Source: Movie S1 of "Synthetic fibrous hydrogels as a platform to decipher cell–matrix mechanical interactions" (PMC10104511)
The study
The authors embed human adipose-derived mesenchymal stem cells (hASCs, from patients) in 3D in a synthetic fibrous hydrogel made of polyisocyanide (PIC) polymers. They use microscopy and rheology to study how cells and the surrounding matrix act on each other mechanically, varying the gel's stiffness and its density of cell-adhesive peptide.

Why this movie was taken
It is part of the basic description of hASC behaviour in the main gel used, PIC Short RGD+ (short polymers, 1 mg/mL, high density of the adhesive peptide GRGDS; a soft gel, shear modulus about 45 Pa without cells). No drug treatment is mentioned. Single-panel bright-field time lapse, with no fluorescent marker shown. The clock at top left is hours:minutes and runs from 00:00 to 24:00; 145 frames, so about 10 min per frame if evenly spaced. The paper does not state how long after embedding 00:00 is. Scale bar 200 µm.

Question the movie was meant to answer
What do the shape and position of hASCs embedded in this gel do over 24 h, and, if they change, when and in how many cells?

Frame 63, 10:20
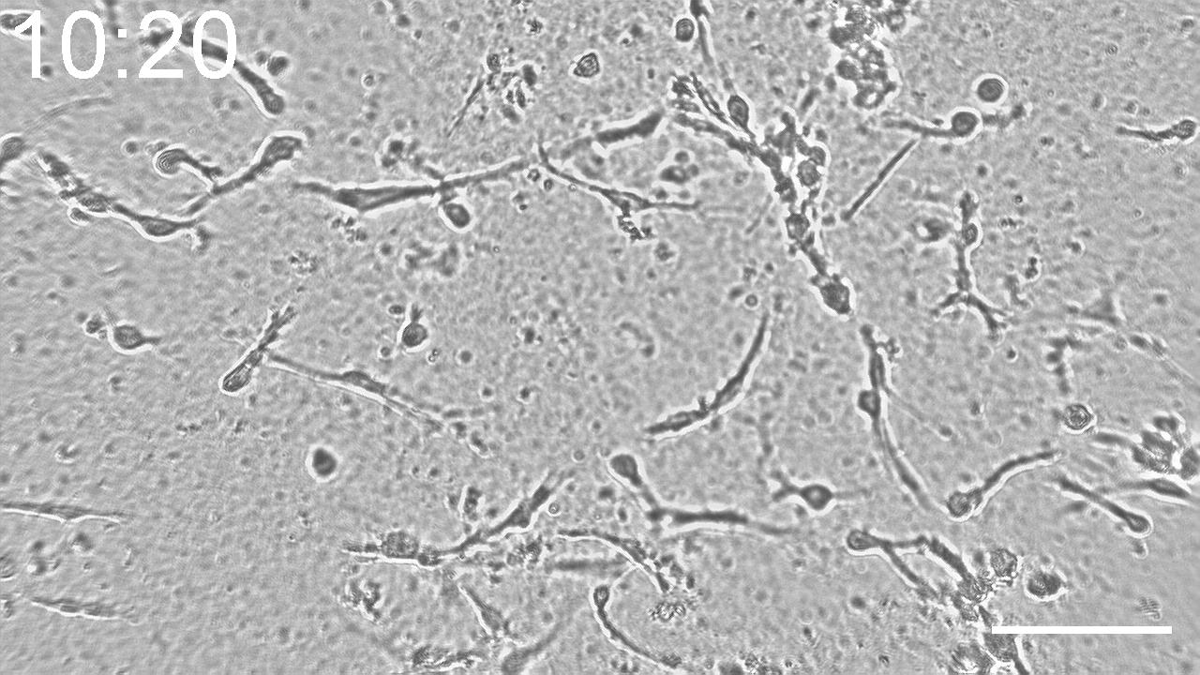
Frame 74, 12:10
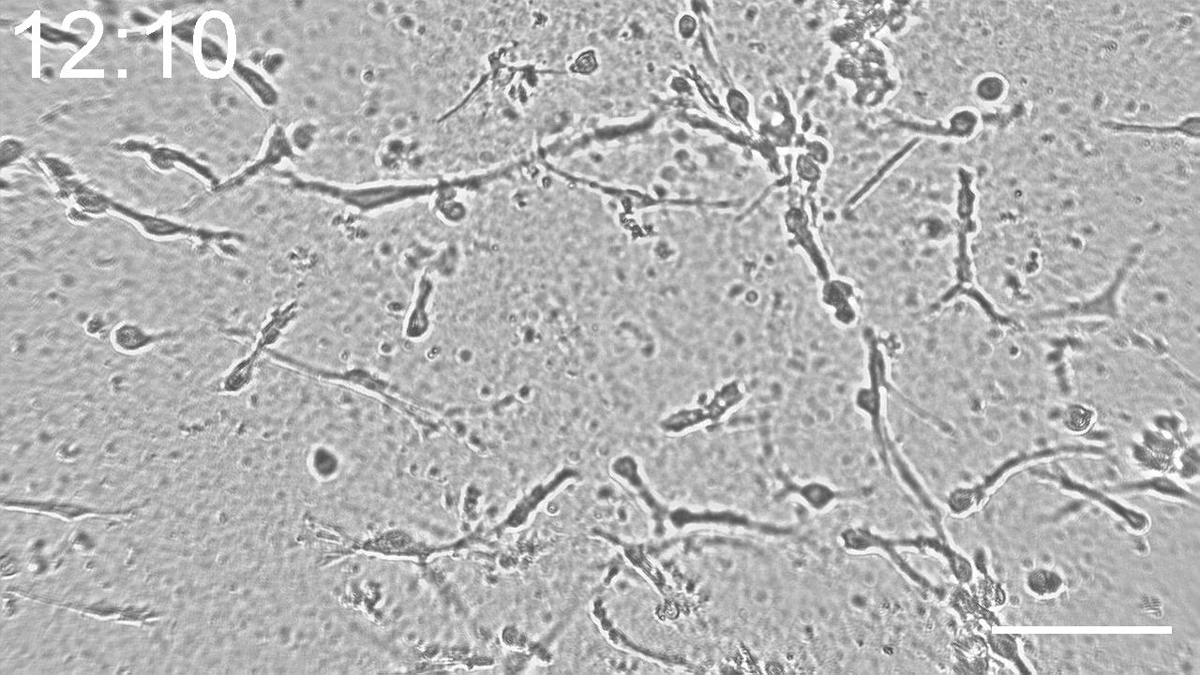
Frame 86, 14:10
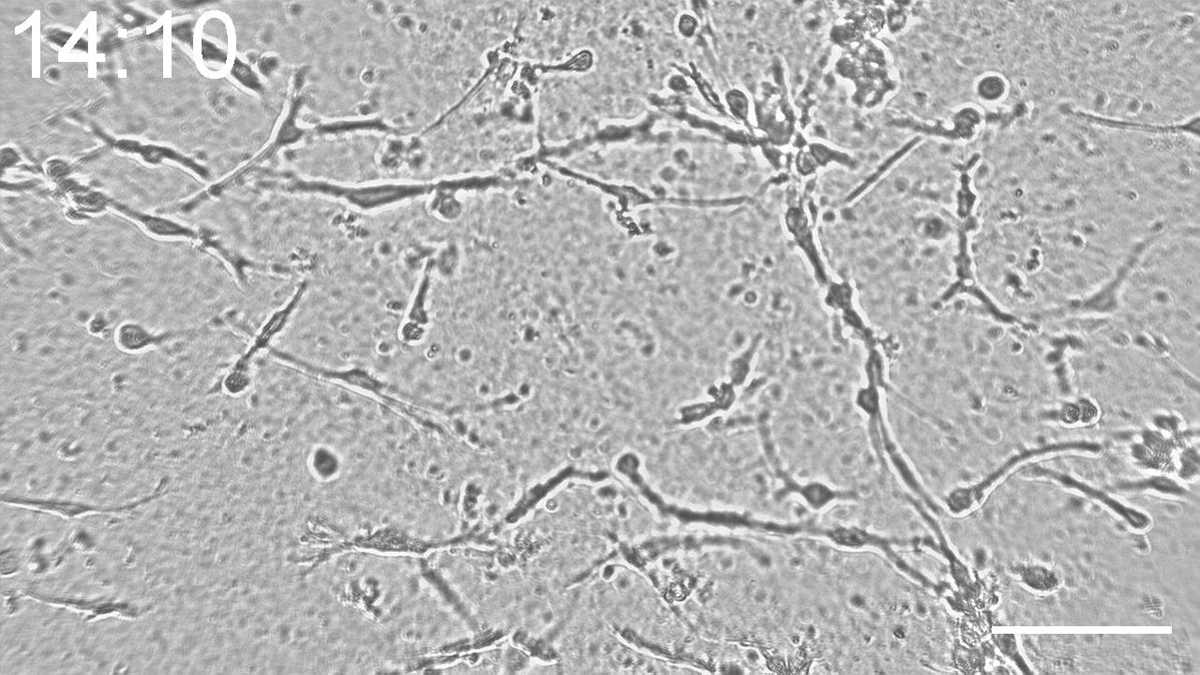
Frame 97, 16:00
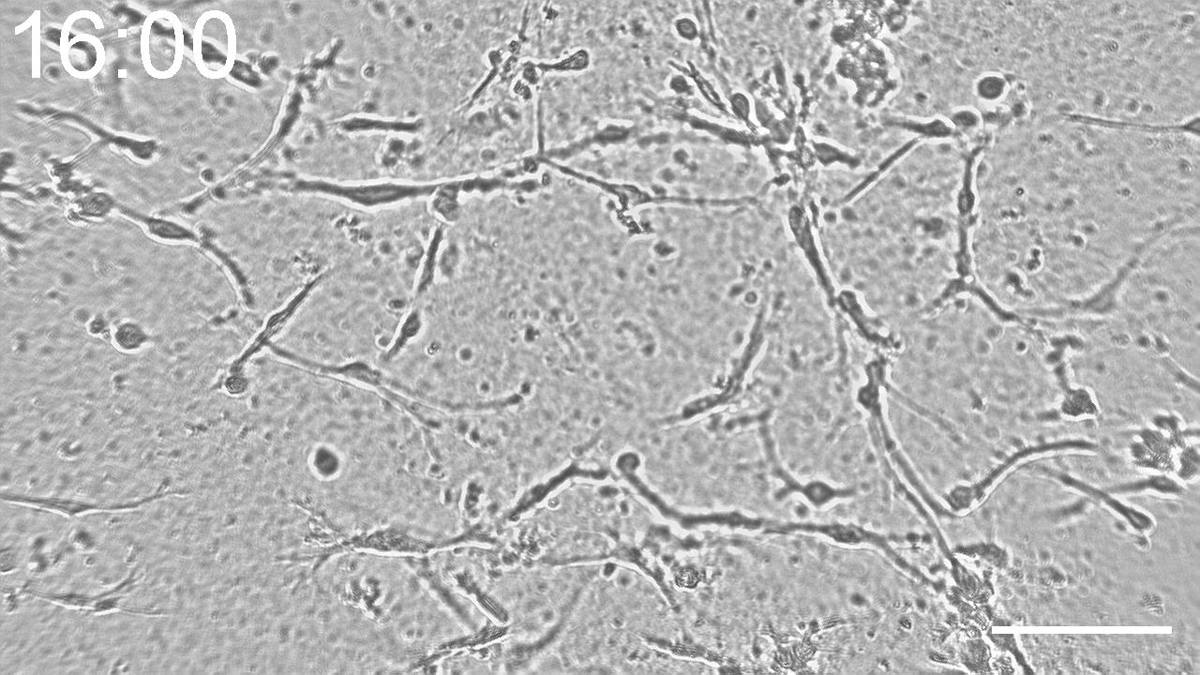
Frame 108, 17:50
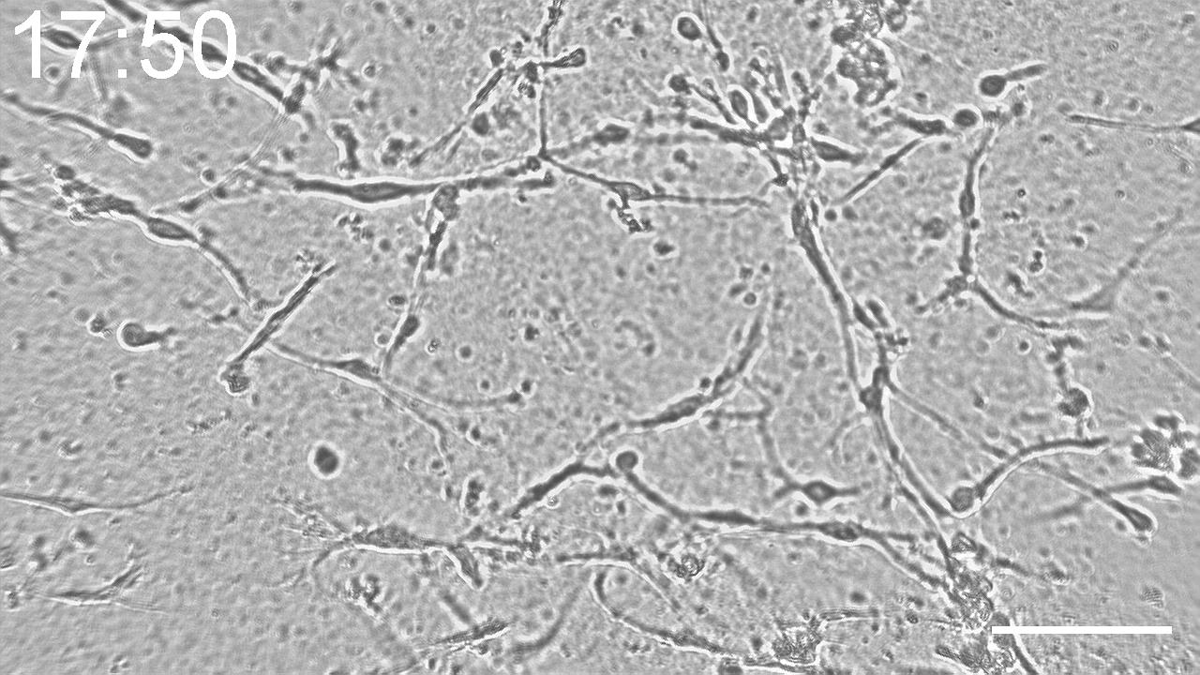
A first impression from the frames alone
The central spindle goes through two load-and-release cycles, and its links are lost in two different ways. The upper tip snaps back by 10:40 and again between 17:50 and 18:00. Both times specks beyond that end spring away by about 1-2 µm, and before the second release they had been drawn in for hours. The lower end then shortens by roughly 50 µm by 18:20 with no outward spring. That suggests failure of a loaded adhesion in the first mode and withdrawal of an unloaded process in the second. The same end fails twice about 7 h apart, like slow stick-slip against a network that recovers elastically. Adhesions and force are not visible, so the mechanism is inferred.

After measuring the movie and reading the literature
One spindle cell repeatedly lets its gel spring
One stretched stem cell in a soft fibrous gel let the gel spring back abruptly by about 2-3 µm on three occasions in a day, once at its lower end and twice at its upper end, so the two ends do not each have their own way of letting go.

First what speaks against the finding. It concerns one cell and three releases, at 10-min intervals, with no adhesion or force marker, and no other movie can be opened. The claim that the two ends are lost in two different ways does not hold: between 08:20 and 08:30, before the reader's window, gel beyond the lower end sprang outward about 2 µm, the largest step there in 92 frame pairs, also when specks were re-measured with the neighbouring round cell excluded. My own first idea, that release of one end makes the other withdraw, also fails its count: 1 of 3 releases.

What stands is abrupt recoil at the upper end. Specks beyond the tip moved out by about 3.1 µm in two steps around 10:30 and about 2.0 µm at 17:50-18:00, ranking first to third for that site and smaller farther away. The tip collapsed both times. A sideways stage jump of 0.8 px falls exactly in frame 109, but the recoil survives its removal. Recoil size alone is not proof: similar steps occurred there in frames 18-20, before the spindle formed, presumably from other cells.

The two upper events differ. Before 18:00 the gel was drawn in 8.1 µm over hours, and only about 24% came back. Before 10:30 it had already crept outward for over an hour; at 10:20-10:30 both ends recoiled with the upper tip in place, and only then did the upper tip collapse with a one-sided recoil. A fall in contractility may have come first. Two releases at one end give one interval, so a stick-slip rhythm cannot be claimed.

The late lower-end loss indeed lacks outward recoil, using a measure that detects it at that end earlier. It is slower and shorter than stated, and partly reversed. That the process was unloaded is a fair inference from the preceding upper release, but it is a single case.

The source paper uses this movie only for spreading and migration. Its Figs 1-5, supplement text, Results and Discussion show pull mapped after cytochalasin, and partly permanent remodelling, but no spontaneous release. Stretch, adhesion failure and sudden recoil are known as slingshot migration. What remains is a modest new case: one stem cell in a very soft synthetic gel that lets go at either end and regrows. The cause is untested.

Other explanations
(1) Stage or focus shift as sole cause: under 3%. For: the real 0.8 px jump at frame 109. Against: recoil survives drift subtraction (all events) and affine subtraction, falls with distance, and controls move 0.2 px or less at 108->109.
(2) Drop in whole-cell contractility first, detachment second. For: two-ended recoil at 63->64 with the tip still in place, and over an hour of outward creep before. Against: one-sided recoil with tip collapse at 64->65; event 2 came while still loading. About 40% for the first step of event 1, about 10% for event 2.
(3) Neighbouring cells pull or release the gel. For: equally large steps at the upper site in frames 18-20, before the spindle formed; gel farther up keeps moving after event 1; a round cell abuts the lower end. Against: timing with tip retreat. About 10% as main cause at the upper end, about 25% for the lower episode at 08:30.
(4) A distinct regulated retraction mode for the quiet lower loss: not excluded, about 15% (n=1).

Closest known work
Nearest, opened (passages): PMC6414652, slingshot migration: cells stretch a synthetic fibrous matrix, trailing-edge adhesion failure gives sudden matrix recoil, tracked with beads; RGD and myosin dependent. Same: stretch, then recoil with tip loss. Differs: aligned kPa fibres, body translocates, and low-stiffness matrices did not consistently recoil. What is left as new: a single hASC in an isotropic 45 Pa PIC gel, releasing at either end and regrowing.
PMC9395190 (opened, passages): two force dipoles and retraction at both ends in a matrix of about 50 Pa, with 5-10 min periods; differs in timescale and in an elastic matrix.
PMC6946139 (opened, passages): gel displacement during endothelial sprout retraction; differs in cell type.
PMC4643399 and PMC6863396 (not opened, abstract excerpts only): adhesion retraction in pliable collagen; rear retraction under low membrane tension.

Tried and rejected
Opposite-end trigger (1 of 3). Two modes tied to two ends (rejected by the lower recoil at 08:30). Stage shift as sole cause. Slow inward drift at the lower end after 18:00 as sign of a loaded process: similar near and far, so regional. Likeness of 24% recovery here to the 24% fall in Fig. 3E: different quantities, not used. Whole-field census: events 63 and 108 rank only 18th and 45th by area moved, so they are local and unremarkable field-wide; it did not isolate tip events in other cells. Automatic tip tracing fails in some frames (e.g. 54, 110), so upper-end positions after frame 100 were not used. One run gave no output and was repeated as a check.

